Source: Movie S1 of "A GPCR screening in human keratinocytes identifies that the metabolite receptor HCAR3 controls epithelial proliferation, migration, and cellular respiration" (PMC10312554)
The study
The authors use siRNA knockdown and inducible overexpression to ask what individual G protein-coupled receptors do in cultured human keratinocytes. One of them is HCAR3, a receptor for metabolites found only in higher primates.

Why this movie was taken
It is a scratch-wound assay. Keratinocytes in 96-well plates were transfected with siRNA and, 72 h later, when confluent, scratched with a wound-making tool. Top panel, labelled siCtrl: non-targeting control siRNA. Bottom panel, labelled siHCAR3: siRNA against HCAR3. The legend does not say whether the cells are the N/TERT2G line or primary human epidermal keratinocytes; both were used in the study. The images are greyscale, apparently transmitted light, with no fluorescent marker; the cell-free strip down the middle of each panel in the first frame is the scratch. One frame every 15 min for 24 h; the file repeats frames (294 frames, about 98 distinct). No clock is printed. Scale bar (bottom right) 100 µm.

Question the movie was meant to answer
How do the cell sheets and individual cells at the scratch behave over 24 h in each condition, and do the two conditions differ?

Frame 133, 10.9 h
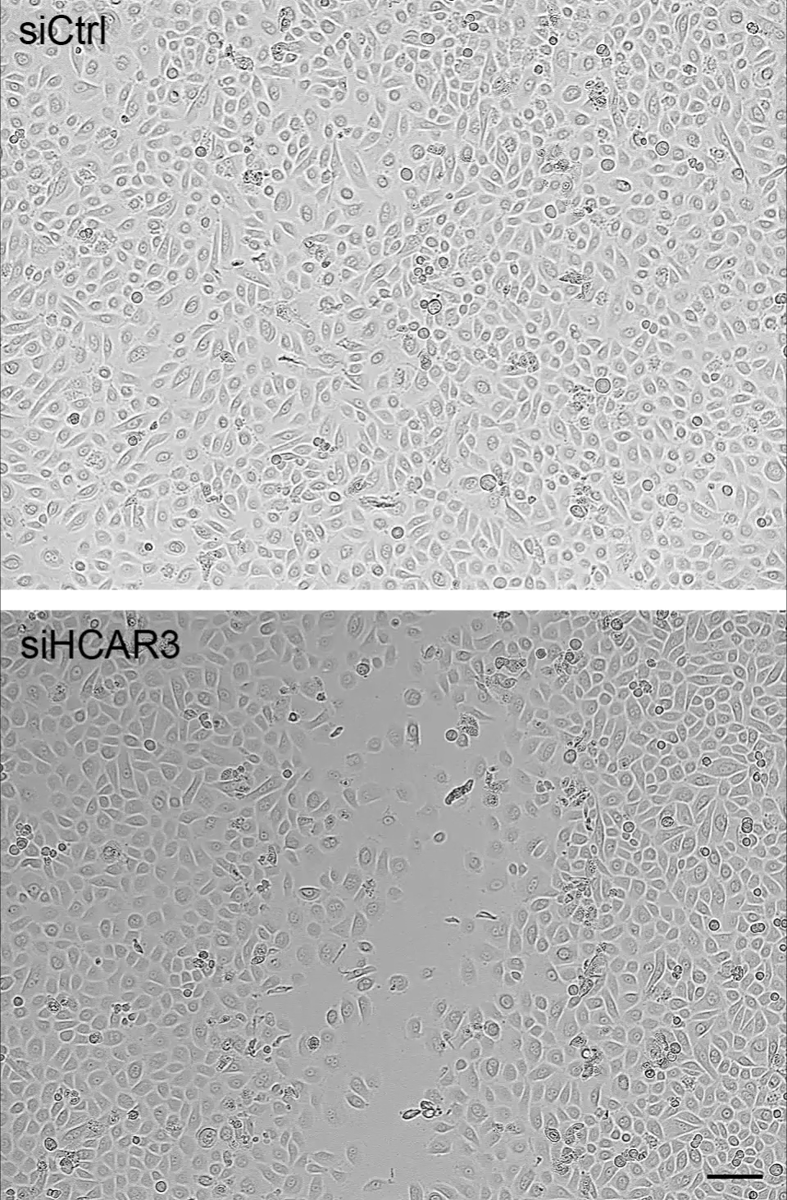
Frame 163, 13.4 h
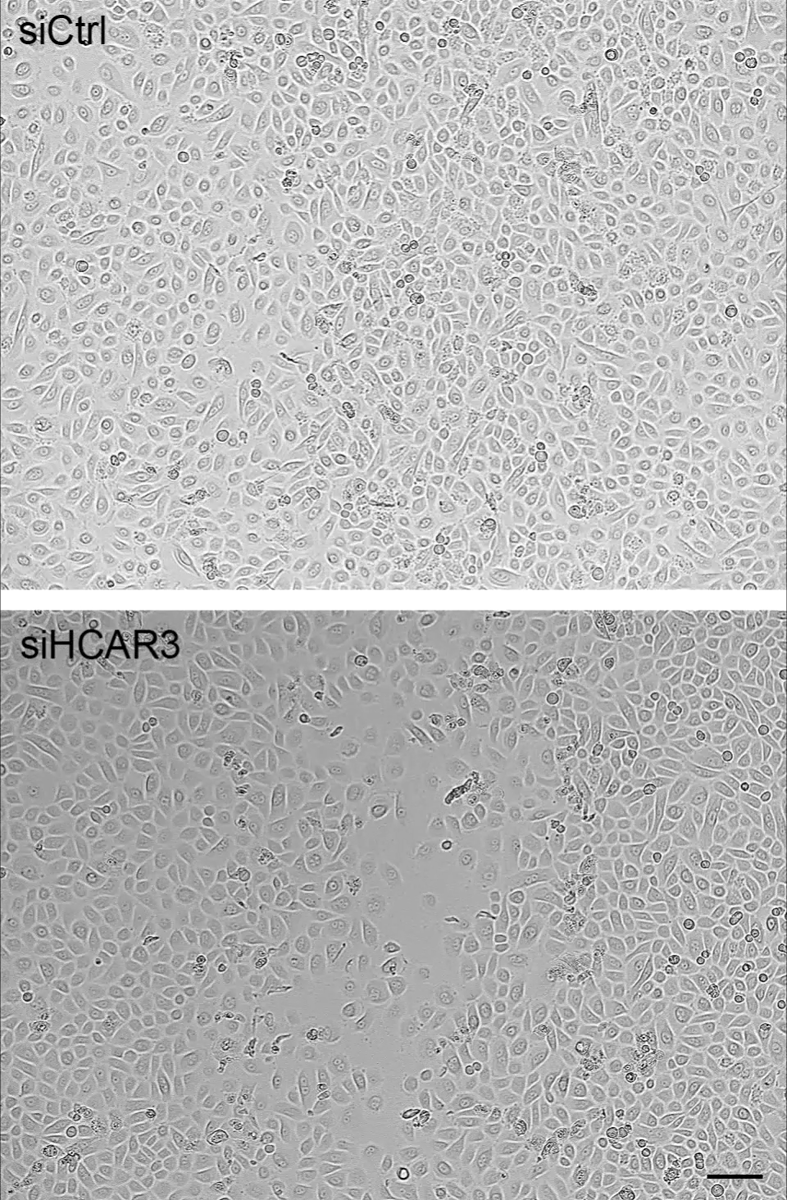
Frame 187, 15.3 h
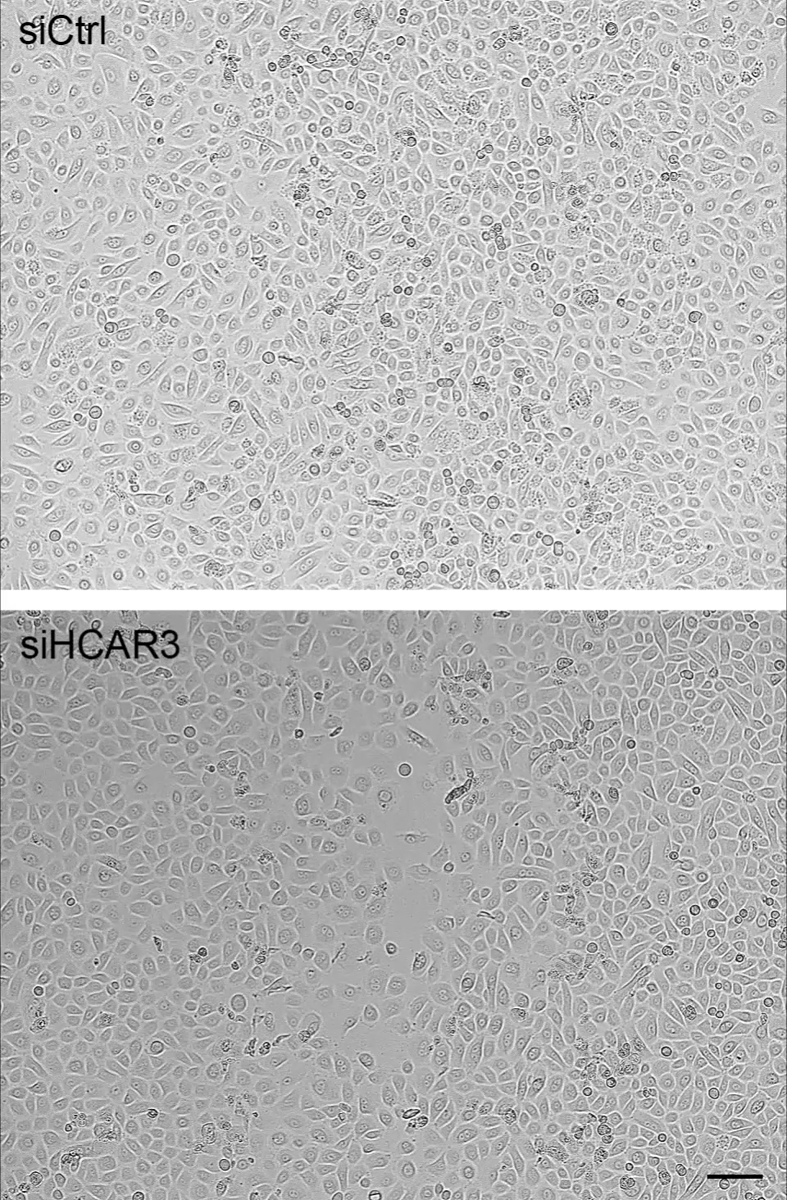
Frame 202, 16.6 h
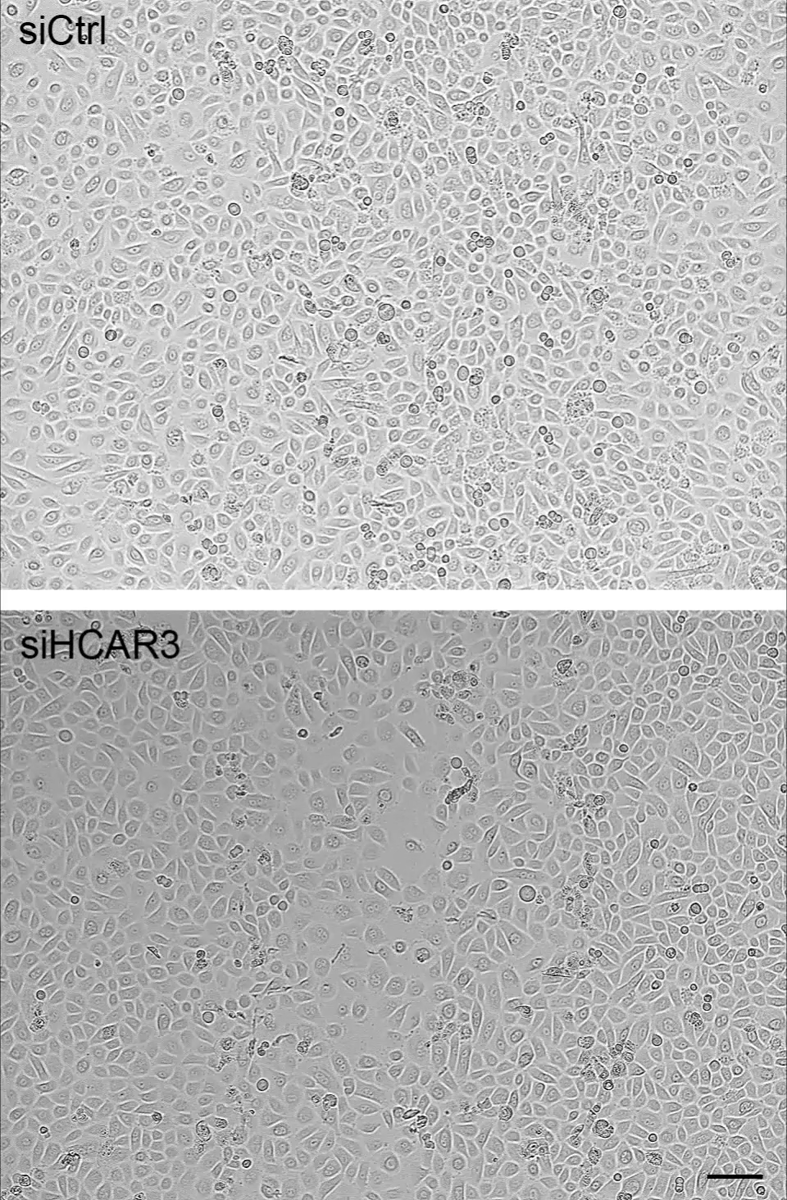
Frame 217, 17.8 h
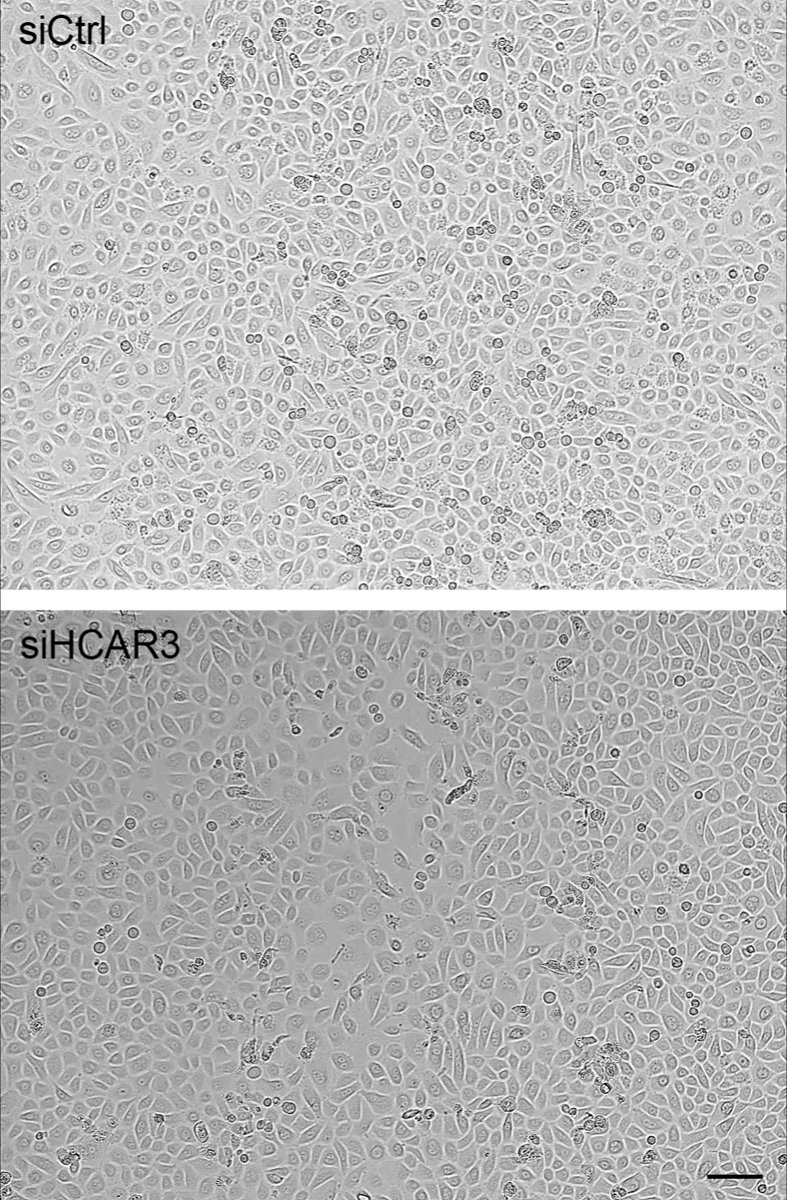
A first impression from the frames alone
The wounds end in opposite packing states: control overfills its former gap, HCAR3 knockdown leaves it thinly covered. Seen: in control, both flanks keep flowing inward until about 17 h, long after the last openings fill at about 10.2 h, and the former gap becomes one of the most crowded zones, with small cells and many rounded ones. In siHCAR3 the former gap is still tiled at 19-24 h by flatter, wider cells than the compact sheets behind. Known: contact and crowding usually slow keratinocytes once a gap closes. Inference: knockdown may change how cells stop and set density, not only how early they start. Control seems slow to sense closure, while knockdown sheets stop supplying cells once thin cover exists. A simple time lag would predict that siHCAR3 at 19-24 h resembles control at 9-14 h, with strong inward flow, but its layer is quiet.

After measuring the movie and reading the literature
One knockdown wound stays thin; its sheet flows slowly
In one filmed pair of scratches, control skin cells briefly over-packed the closed gap and then moved back out, while the HCAR3-knockdown sheet flowed in at under half the speed, slowed before the gap closed and left it thinly covered.

What cannot be tested comes first. There is one knockdown field and one control field, no film past 24 h, no division count and no rescue. Nothing here shows that HCAR3 sets a stopping rule, and the tiles counted below are parts of one sheet.

A scratch can be covered by flow of the sheet behind the edge or by a few spreading edge cells. The first reader proposed that control overfills because it senses closure slowly, while knockdown sheets stop supplying cells once thin cover exists.

The density contrast is present in this pair. Five hours after each closure the control gap stands at 1.18 of its flanks and the knockdown gap at 0.83. Knockdown thinness holds at five of five detector scales; control overfill holds at four of five at 14 h but only three of five near the end. 'Opposite end states' is therefore too strong: control overfills transiently and returns close to level, partly crowded in appearance by rounded dark cells.

Flow was measured in 28 tiles per condition. Control runs inward at 29 to 21 um/h until about 14 h, with 28 of 28 tiles still inward at 10-14 h although the gap is covered, then reverses to -9. Knockdown runs at 12-13 um/h until 10 h, drops to 8 at 10-14 h, and ends at 3. A pure lag is rejected, as the reader argued, and uniform slow motion also fits badly.

The stopping rule is less secure. Knockdown flow stays at 0.38-0.53 of control by the clock from 2 to 18 h, falls before cover is complete, and has no step at closure. Those facts favour low amplitude throughout. But the fall starts when about half the middle is covered, the right side slows clearly only when 28% or less is open, and at matched openness knockdown has lost more of its flow than control. Movie S2 -Dox cells do not follow the same clock, so partial cover as a trigger remains possible. My earlier wording, fading from 6 h, was wrong.

Control's reversal resembles PMC9276766, where colliding monolayers turn from convergent to divergent flow. Continued flow after cover needs no deafness to contact, since its centre was still less dense than its flanks at closure.

The source paper reports slower closure and shorter paths, with proliferation near 0.7 of control, but no density or flow after closure; Figs S4 and S5 add none. Its own example stays open at 24-48 h, so this film may be a mild case. Control overfilling is absent in the one other movie. I judge this an extension of the known migration defect, about 60% likely, with mechanism untested.

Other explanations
1. Altered stopping or density set-point. For: at matched openness (about 0.3 to under 0.05) control keeps 85% of its starting flow, knockdown 42%; a pure lag fails (3-4 um/h at 18-24 h v control 25 to 21 at 6-14 h); a 2.1-fold stretch of control predicts about 10 um/h and a ratio near 1.05 at 24 h, observed 3.3 and 0.84 (inference). Against: same fractional decline by clock, no step at closure, 23/28 tiles still inward after it. About 20%.
2. Simple lag: about 5%.
3. Fewer divisions: the paper shows N/TERT2G proliferation near 0.7 of control (Fig. 1G). Not measured here. About 10% as main cause, likely contributory.
4. Well-to-well variation or imaging: N = 1; control overfill is absent in -Dox; uneven knockdown illumination. About 15%, overlapping with the others.
5. Detector artefact: flat cells are double-counted, which works against the finding; merging of small cells at coarse scales nearly erases it.

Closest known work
Nearest: PMC9276766 (opened): colliding epithelial monolayers turn from convergent to divergent flow soon after contact, and boundary motion follows density gradients. Same as the control sequence here; differs in cell type, free expansion, no knockdown.
PMC10312554 (source, opened): reduced migration after HCAR3 knockdown; no density or flow.
PMC5990758 (opened): MDCK sheet velocity depends on density; no closure.
PMC8554533 (opened in passages): GCN2 loss slows N/TERT scratch closure; no density profile in the passages read.
PMC6131553, PMC7283219: abstracts only.
Left as new: in 1 film, the low-density seam after HCAR3-knockdown closure and its flow time course.

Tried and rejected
Window PIV had too few trusted vectors in control, replaced by frame-averaged correlation (11, 21, 39); a synthetic shift was recovered near +15 um/h (11). My first claim, that knockdown flow fades from about 6 h with the gap three-quarters open, failed the tile test (39). Rounded-cell numbers showed little excess (19), so only dark area is reported. Early Movie S2 counts and open fractions count compression noise (20, 31). Shuffled tiles (38) were inspected, not formally counted. Stage drift excluded (10).

